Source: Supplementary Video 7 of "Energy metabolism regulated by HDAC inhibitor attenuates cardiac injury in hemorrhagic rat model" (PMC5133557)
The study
The authors work with rats after severe blood loss and with rat H9c2 cardiomyoblasts under hypoxic injury (in their cell model, chemical hypoxia with CoCl2). They study valproic acid (VPA), an HDAC inhibitor, and MCL-1, a mitochondrial anti-apoptosis protein, in relation to energy metabolism.

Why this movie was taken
It is one of a set of live recordings of H9c2 mitochondria with MCL-1 overexpressed or silenced, or Tim50 silenced, each with or without VPA. Here the cells were transfected with MCL-1 siRNA, subjected to hypoxic injury and given no VPA. Green shows mitochondria; the text available does not name the dye, and W=523 printed in the frames is probably the emission wavelength in nm. Single panel, DeltaVision microscope. The printed clock runs from 0 to about 9 h over 55 frames, so about 10 min apart; how time zero relates to the start of hypoxia is not stated. Scale bar 25 µm.

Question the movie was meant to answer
What happens over time to the mitochondria of MCL-1-silenced cells under hypoxic injury without VPA?

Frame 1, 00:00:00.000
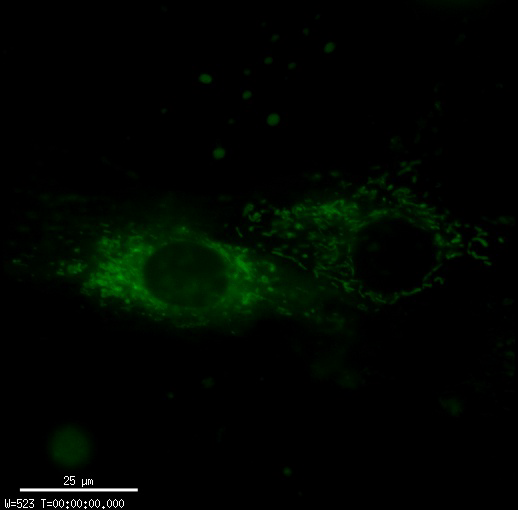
These are rat H9c2 cardiomyoblasts, whose mitochondria normally form a branched, moving network kept in balance by fusion and fission, making ATP by oxidative phosphorylation. In other work, MCL-1 on the outer mitochondrial membrane restrains BAX and BAK, while a matrix form supports cristae, respiration and fusion. Silencing MCL-1 during hypoxic injury, without VPA, therefore tests whether mitochondria can hold their shape and membrane integrity when both safeguards are weakened.

Two neighbouring cells are well resolved, and they start in different states. One keeps sharply labelled mitochondria around its unlabelled nucleus: many short rods, some curled or ring-like forms, and a few threads several micrometres long. Its network is thus partly fragmented, but its organelles still retain label. The other cell has mitochondria crowded around the nucleus, mostly as dots and short pieces, within a diffuse cytoplasmic haze that faintly covers the nucleus too. Its mitochondria may be losing dye as their potential falls, but a thicker cell contributing out-of-focus light would look similar.

Both cells still have an intact outline around the nucleus and mitochondria spread into the cytoplasm, so neither has clearly collapsed. The fragmentation cannot yet be assigned to MCL-1 loss, since hypoxia alone could cause it and knockdown in each cell is unseen.

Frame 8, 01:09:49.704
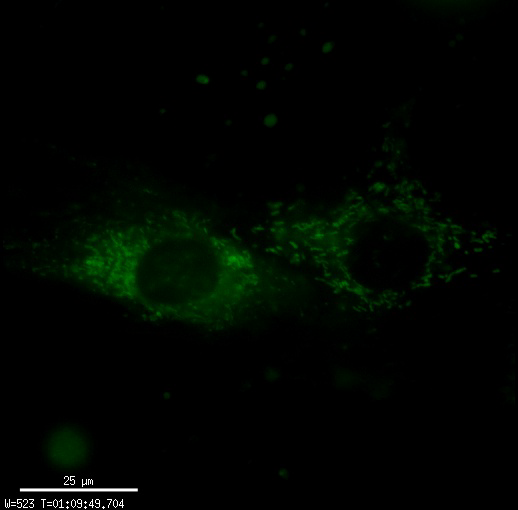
The better-resolved cell's mitochondria become modestly shorter while remaining mobile and labelled. Most were already short rods at the start; over this interval the share of segments longer than 3 µm falls from about 19% to 14%, as threads along its nucleus and curled forms toward its edges give way to separate, stubby rods. Fission therefore slightly outpaces fusion. In other work, hypoxia alone fragments H9c2 mitochondria through the DRP1 receptors MiD49/51 (PMC13024988), so weaker fusion without MCL-1 is plausible but not needed; threads moving out of focus could also contribute. Some rods on one flank, at right angles to the line joining the two cells, are drawn into a tapering extension, so transport or reshaping of the cell still redistributes them.

The hazier cell keeps distinct dots and short rods, and its diffuse signal has not grown; if anything it is slightly weaker. That weakens my suggestion of ongoing dye release and favours cell thickness or stable background labelling. Its mitochondria have thinned out in the part facing the neighbour and now form a compact group beside the nucleus. Neither cell has rounded up or abruptly lost its label, so over this first 70 minutes the network is remodelling without visible collapse.

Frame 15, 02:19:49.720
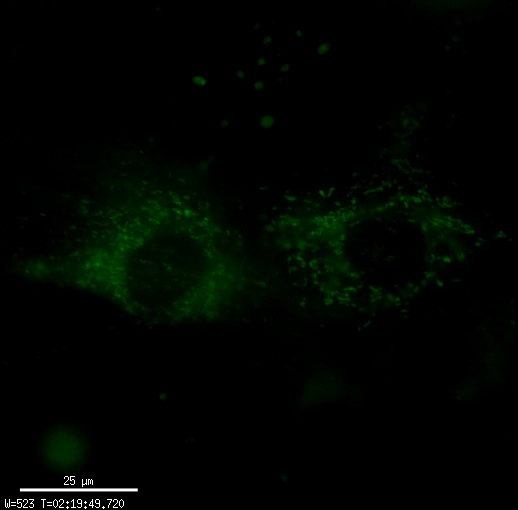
The hazier cell is spreading its mitochondria out. The dense groups that flanked its nucleus have loosened step by step into scattered dots and short rods, many now in a broadening area of cytoplasm on one flank of the nucleus, so the perinuclear clustering was reversible. Transport along microtubules and flattening of the cell could both do this. Its overall signal has also weakened, which could mean thinner cytoplasm, bleaching or a partial fall in membrane potential if the dye is potential-sensitive. Faint mitochondria now appear across both nuclei, so a small focus change may contribute.

The other cell's mitochondria stay short and labelled but keep changing places: some now line one edge of its nucleus, while others form small clumps with gaps between them. No long-thread network has returned, so fusion has not visibly restored it. Continued movement implies enough ATP for motors, and neither cell has rounded up; dispersal and dimming alone do not show mitochondrial failure.

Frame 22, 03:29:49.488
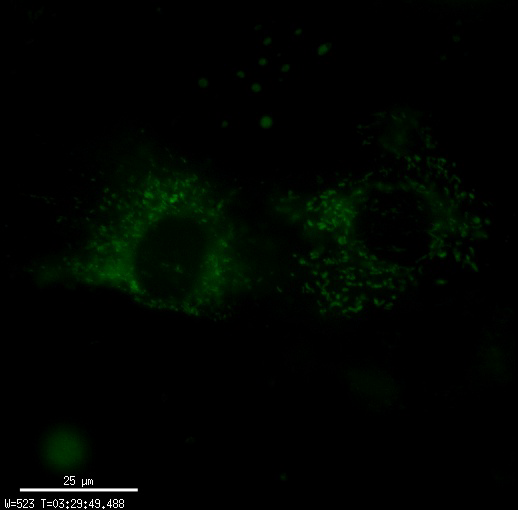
The better-resolved cell is rearranging its interior while its mitochondria stay divided. Its nucleus shifts about 5 µm, mostly in the first 40 minutes, and separate short rods fill a broad patch of cytoplasm on the side it leaves. The nearby debris holds position, so this is real cell movement, probably cytoskeletal reshaping that carries organelles along. Individual rods remain distinct and labelled, but no long threads re-form. A few mitochondria look rounder or curled; hypoxic stress can produce swollen or ring-shaped mitochondria in other cells, but here they are near the resolution limit.

The hazier cell partly reverses its earlier spreading: its small mitochondria gather into a denser cap at one end of the nucleus, which turns and becomes more upright, while the tapering extension away from the neighbour dims and blurs. The extension may be retracting or leaving focus. Both cells keep their labelled mitochondria without rounding up, so persistent fragmentation has not yet led to visible collapse.

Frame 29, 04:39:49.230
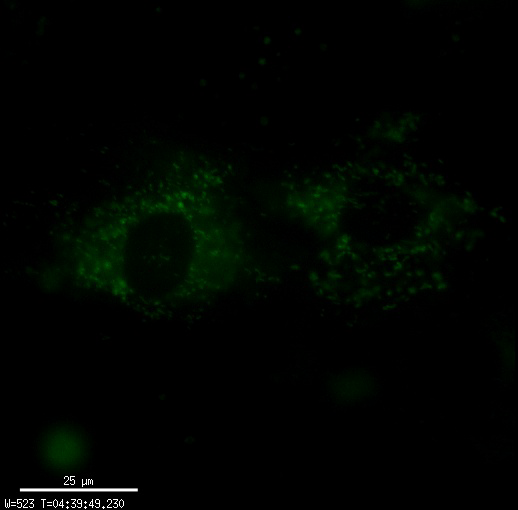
Both cells keep moving their fragmented mitochondria around rather than rebuilding a network or collapsing. In the better-resolved cell, the broad patch of rods beside the nucleus gradually spreads into a band beneath it, while the group facing the neighbour shifts outward and a label-poor gap opens between the two. Its nucleus moves about 3 µm the same way, so cytoskeletal reshaping probably carries organelles along, with motor transport adding to it.

The hazier cell spreads mitochondria along its outer flank, and its bright concentration at the base of the tapering extension evens out. A few short rods enter thin cytoplasm facing the neighbour, showing that this cell still populates its periphery.

Labelling weakens and some rods look blurrier and rounder, but small nearby debris loses most of its brightness within about half an hour while a larger particle outside the focal plane does not fade. A focus shift therefore explains the blurring better than bleaching; it is not evidence of depolarisation or swelling. After more than four and a half hours of recording, division persists without visible rounding up or mass dye release.

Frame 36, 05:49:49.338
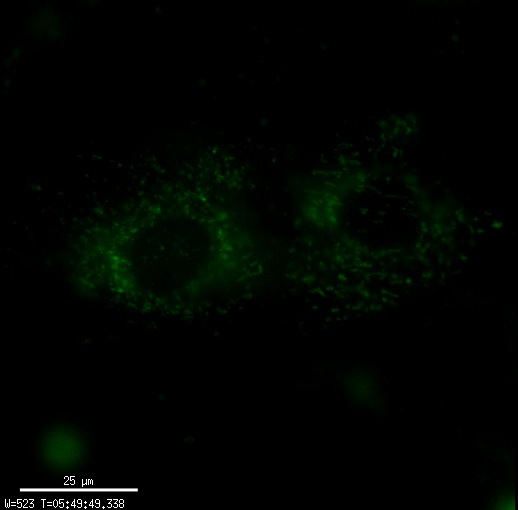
Both cells continue to redistribute fragmented mitochondria, so fission-dominated shape still coexists with active organelle movement. In the better-resolved cell, the band of rods beneath the nucleus spreads toward the neighbour and fills most of the label-poor gap, making that gap a temporary rearrangement rather than lasting loss. By the end, a few thin, aligned rods or short threads lie between its nucleus and the neighbour. Limited fusion, stretching along microtubules or a small focus change could reveal them; no connected network returns.

In the hazier cell, the nucleus gradually changes from upright to tilted and rounder in outline, while the cap above it loosens into scattered dots and rods. Distinct mitochondria now appear on its neighbour-facing side, and its outer flank draws inward late in the interval. Cytoskeletal reshaping probably moves nucleus and organelles together. Retained, discrete labelling gives no sign of collapse after nearly six hours, but does not establish normal respiration.

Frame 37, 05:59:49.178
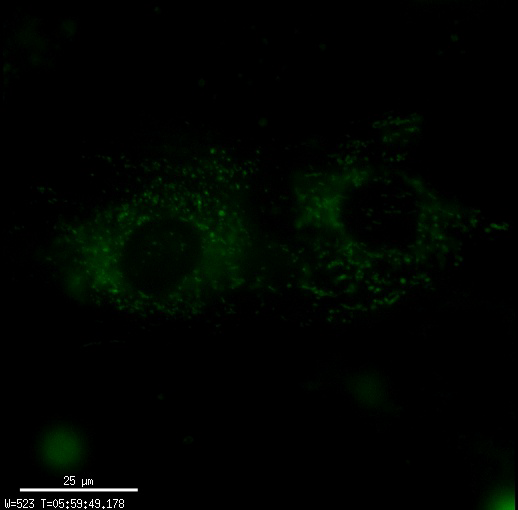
The better-resolved cell is lining its mitochondria up again while staying largely divided. In ten minutes, the clump of dots at its outer tip becomes two or three parallel streaks. Below the nucleus, scattered rods now form curved chains several micrometres long, and a small outlying group also stretches out. Rods drawn end to end along microtubules, brief fusion or cytoplasm under tension could each do this; without seeing rods merge or share contents, fusion is only a possibility. The aligned rods facing the neighbour are mostly lost in a blurrier patch, so that arrangement was short-lived or has left focus.

The hazier cell keeps its mitochondria as fine dots. The dense group flanking its nucleus loosens, dots spread more evenly through the cytoplasm above, and the nucleus shifts about 2 µm away from the neighbour. A few dots look larger and round, perhaps swollen or clustered mitochondria, but sharper focus could also reveal them. At six hours, both cells still show discrete labelled mitochondria without rounding up.

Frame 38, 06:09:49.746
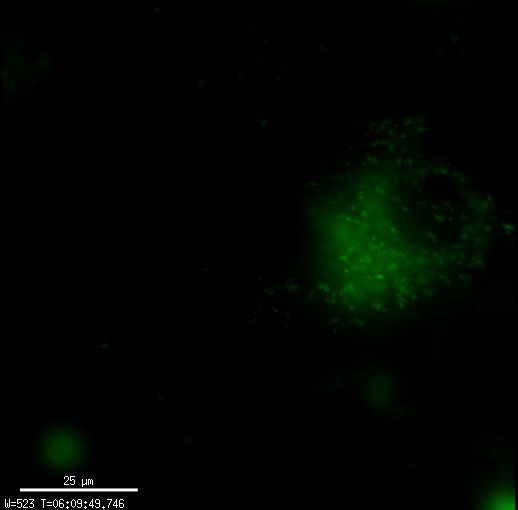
The hazier cell abruptly retracts onto its neighbour: within ten minutes its mitochondria, cytoplasmic haze and nuclear outline leave their place together, while nearby debris stays put and visible, so focus loss or bleaching is unlikely. A broad, blurred glow now covers the neighbour-facing side of the other cell, and the label gained there is at least as great as that lost from the vacated ground. The cell has therefore probably contracted into a thick mass over its neighbour rather than ruptured or floated away; thickening or brightening of the remaining cell alone is a less economical explanation. Mitochondrial depolarisation alone should not move a whole cell. A few rods and dots strung along the vacated ground resemble mitochondria caught in thin trailing processes.

The remaining cell's nucleus shifts about 10 µm away from its neighbour, far faster than before, perhaps pushed or recoiling as contacts broke. Its aligned chains give way to short rods and clumps, still labelled and distinct. MCL-1 loss could favour BAX/BAK-driven death, but no mitochondrial collapse was visible first, and retained labelling evidently did not predict this cell's stability.

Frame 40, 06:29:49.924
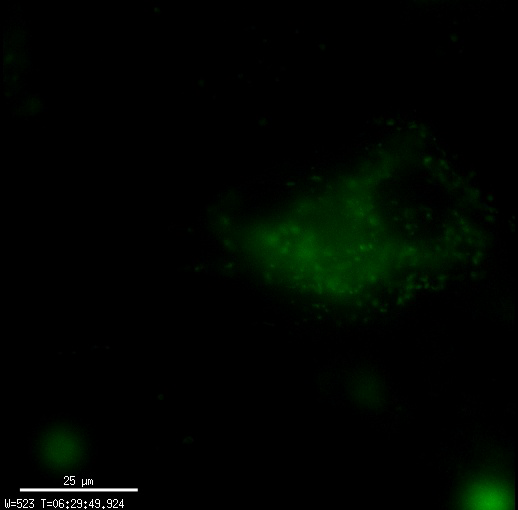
The blurred mass beside the remaining nucleus is reaching back toward the ground the hazier cell vacated. It moves little at first, then extends roughly 12-14 µm between about 6:20 and 6:30, tapering as it dims and revealing soft-edged mitochondrial dots inside. This organised advance supports a contracted but living cell re-spreading over or beside its neighbour. The remaining cell extending its own thick cytoplasm could look similar, because the boundary between the two is not resolved.

In the remaining cell, short rods first align along straight, tensioned-looking margins, some end to end. Ten minutes later they are mostly separate, rounder dots, while the nucleus moves back only about 3 µm. Further fission or swelling could produce this, but some debris also dims, so defocus may contribute. Mitochondria stay discretely labelled, so the dimmer mass need not mean depolarisation; spreading would also thin it.

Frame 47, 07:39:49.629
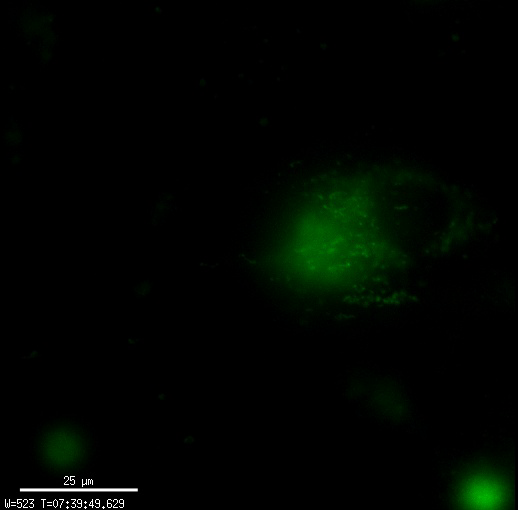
The blurred mass abandons its advance and contracts into a compact mound beside the remaining nucleus, so its re-spreading was only transient. Its tapering tip, carrying bright mitochondrial clumps, holds until about 6:50 and then draws in, for a total of roughly 8 µm by 7:10. The clumps are gone by 7:30, dispersed or out of focus, while the diffuse glow becomes denser. Contractile actomyosin and weakening adhesion are plausible causes; thin, mitochondria-dotted strands on the vacated side resemble retraction fibres.

The remaining cell also gives up its tapering flank extension: that margin pulls in about 8 µm, mostly between 6:50 and 7:10, while the end farthest from the vacated ground holds its place. Its rods pack into a narrow band below the nucleus, and the labelled area of mound and cell together shrinks by about a fifth. Distinct rods and a few short threads lie across the mound, suggesting flat cytoplasm beneath thicker material. That fits an overlying rounded cell, but the remaining cell thickening itself is not excluded. The glow grows denser while total label hardly changes, so concentration by thickening explains it without new signal; persistent, discrete mitochondria argue against wholesale collapse, though shrinking cell area now suggests stress.

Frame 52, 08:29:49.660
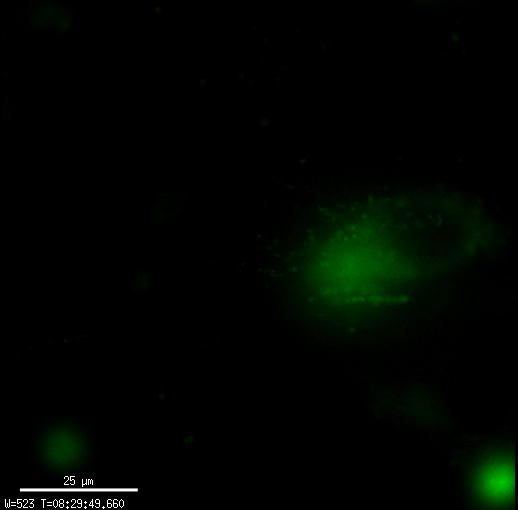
The remaining cell and its mound are drawing in together, away from the vacated ground and toward one straight margin, mostly after about 8:10, while the scattered debris holds position. The mound moves about 7 µm and the nucleus about 5 µm in the same direction. The opposite margin retreats by about 6 µm, but the straight margin hardly moves, so it probably stays anchored as actomyosin pulls the rest toward it. There, the loose band of rods condenses into a single beaded line about 15 µm long. Crowding along a taut cell edge or cytoskeletal bundle explains this more simply than fusion. Such coordinated movement means the two are coupled, or that the mound belongs to this cell; the overlying-cell reading is now less secure.

Individual mitochondria fade from the mound and blur around the nucleus, fitting a thickening, rounding cell, though early dye loss could contribute. The glow does not brighten, giving no support for continuing release. Dots remain in thin cytoplasm behind the moving mound, so contraction is partial, and labelling persists.

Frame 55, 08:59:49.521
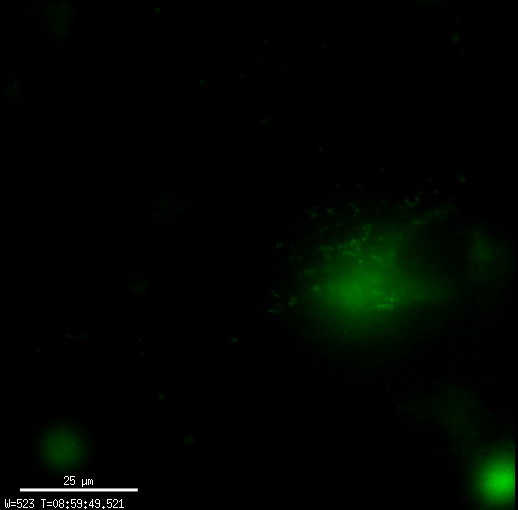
The remaining cell loosens its taut edge while part of its thin cytoplasm fills with mitochondria again, so the contraction was not a one-way collapse. By 8:40 the beaded line buckles into a zigzag of dots and short rods, then becomes clumps and finally a streak about 5 µm long. Such rapid disassembly supports crowding along an edge or cytoskeletal bundle rather than fusion. The fragments stay within about 1 µm of the old line while the mound shifts about 5 µm toward and across it, so these mitochondria probably sit in a flat, anchored layer beneath thicker, moving material. That again fits a contracted cell lying over its neighbour, though one cell's thick body sliding over its own thin edge would look alike.

On the opposite side, short and curled mitochondria become distinct beyond the nucleus, while the labelled rim around it breaks up and dims. Cytoplasmic re-spreading and transport probably contribute, but focus closer to the substrate could produce both changes.

After nine hours, mitochondria remain labelled, mobile and fragmented without rebuilding a lasting network. The cells' retraction suggests injury, but does not prove MCL-1-dependent death; that requires comparison with many control-siRNA cells.

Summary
H9c2 mitochondria balance fusion against fission while motors and the cytoskeleton position them. In other work, MCL-1 restrains BAX/BAK and supports cristae and fusion. Here one cell began with mostly short rods, curled forms and some threads, and its hazier neighbour with mostly dots and short pieces. By about 1:10 most of the first cell's threads had given way to short rods, a modest shift that then levelled off. Until about 6:00 both cells kept moving discrete, labelled mitochondria; alignments formed briefly, but no lasting network returned. Between 5:59 and 6:09 the hazier cell abruptly retracted, and a blurred mass appeared beside the remaining nucleus. The label gained there at least matched the label lost from the vacated ground, so the mass is probably that cell contracted over its neighbour. It re-extended by 6:30, then became a compact mound by about 7:40. The mound and remaining cell drew together mostly after 8:10, with rods lined along a taut margin by 8:30. By 9:00 this line had broken up in place, yet rods and curled mitochondria were still labelled in thin cytoplasm. The retraction suggests injury; death was not shown.

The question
The movie answers partly. Mitochondria shorten slightly and early in the better-resolved cell (segments over 3 µm fall from about 19% to 14% between the start and 1:10, then stay near that level to 6:00) and remain mobile, mostly divided and labelled. Aligned chains at 6:00 and curled forms at 9:00 do not amount to a restored network. The pair later loses spread area, abruptly at 6:09 (compare 5:59) and further until about 7:40; after that the area is steady while a diffuse mound hides many mitochondria. Loss of potential, outer-membrane permeabilisation and ATP failure cannot be judged: the dye is unnamed, and focus, thickness and possible bleaching affect brightness.

The companion recordings help only a little. A non-targeting-siRNA cell without VPA also has short, dot-like mitochondria and later a denser perinuclear glow, but it stays spread with no abrupt retraction. An MCL-1-silenced, VPA-treated cell contracts just as suddenly (5:29-5:39). Fragmentation is thus not special to MCL-1 loss; sudden retraction is seen in both MCL-1-silenced fields and not in that control. With one field each and knockdown unmeasured in these cells, MCL-1's contribution remains unresolved.

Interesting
The hazier cell retracted within ten minutes while its mitochondria were still discretely labelled. Adhesion or contractility may fail before visible mitochondrial collapse. I am fairly sure of the retraction, but not of its cause. Faster imaging with membrane, actin, TMRM and caspase reporters, with and without a ROCK inhibitor, would order the events.

Divided mitochondria repeatedly lined up, in chains at 6:00 and along an edge at 8:20-8:30, then dispersed within 10-20 minutes. Cytoskeletal tension or tracks may align them without fusion. I am moderately confident; matrix photoactivatable GFP would test content sharing, and microtubule and actin labels would identify the guide.

Mitochondria-like dots lay in rows on ground vacated by the cell, first at 6:09-6:19 and again at 7:40. They might be trapped in retraction fibres, or discarded in migrasomes, as damaged mitochondria are in some migrating cells (mitocytosis, PMC9023195). By 8:10 dots on this side lay closer to the mound, which fits thin processes still joined to the cell better than discarded organelles. Confidence is low, since debris could look similar. Membrane and TSPAN4 labels, a second mitochondrial marker and correlative electron microscopy could distinguish these.

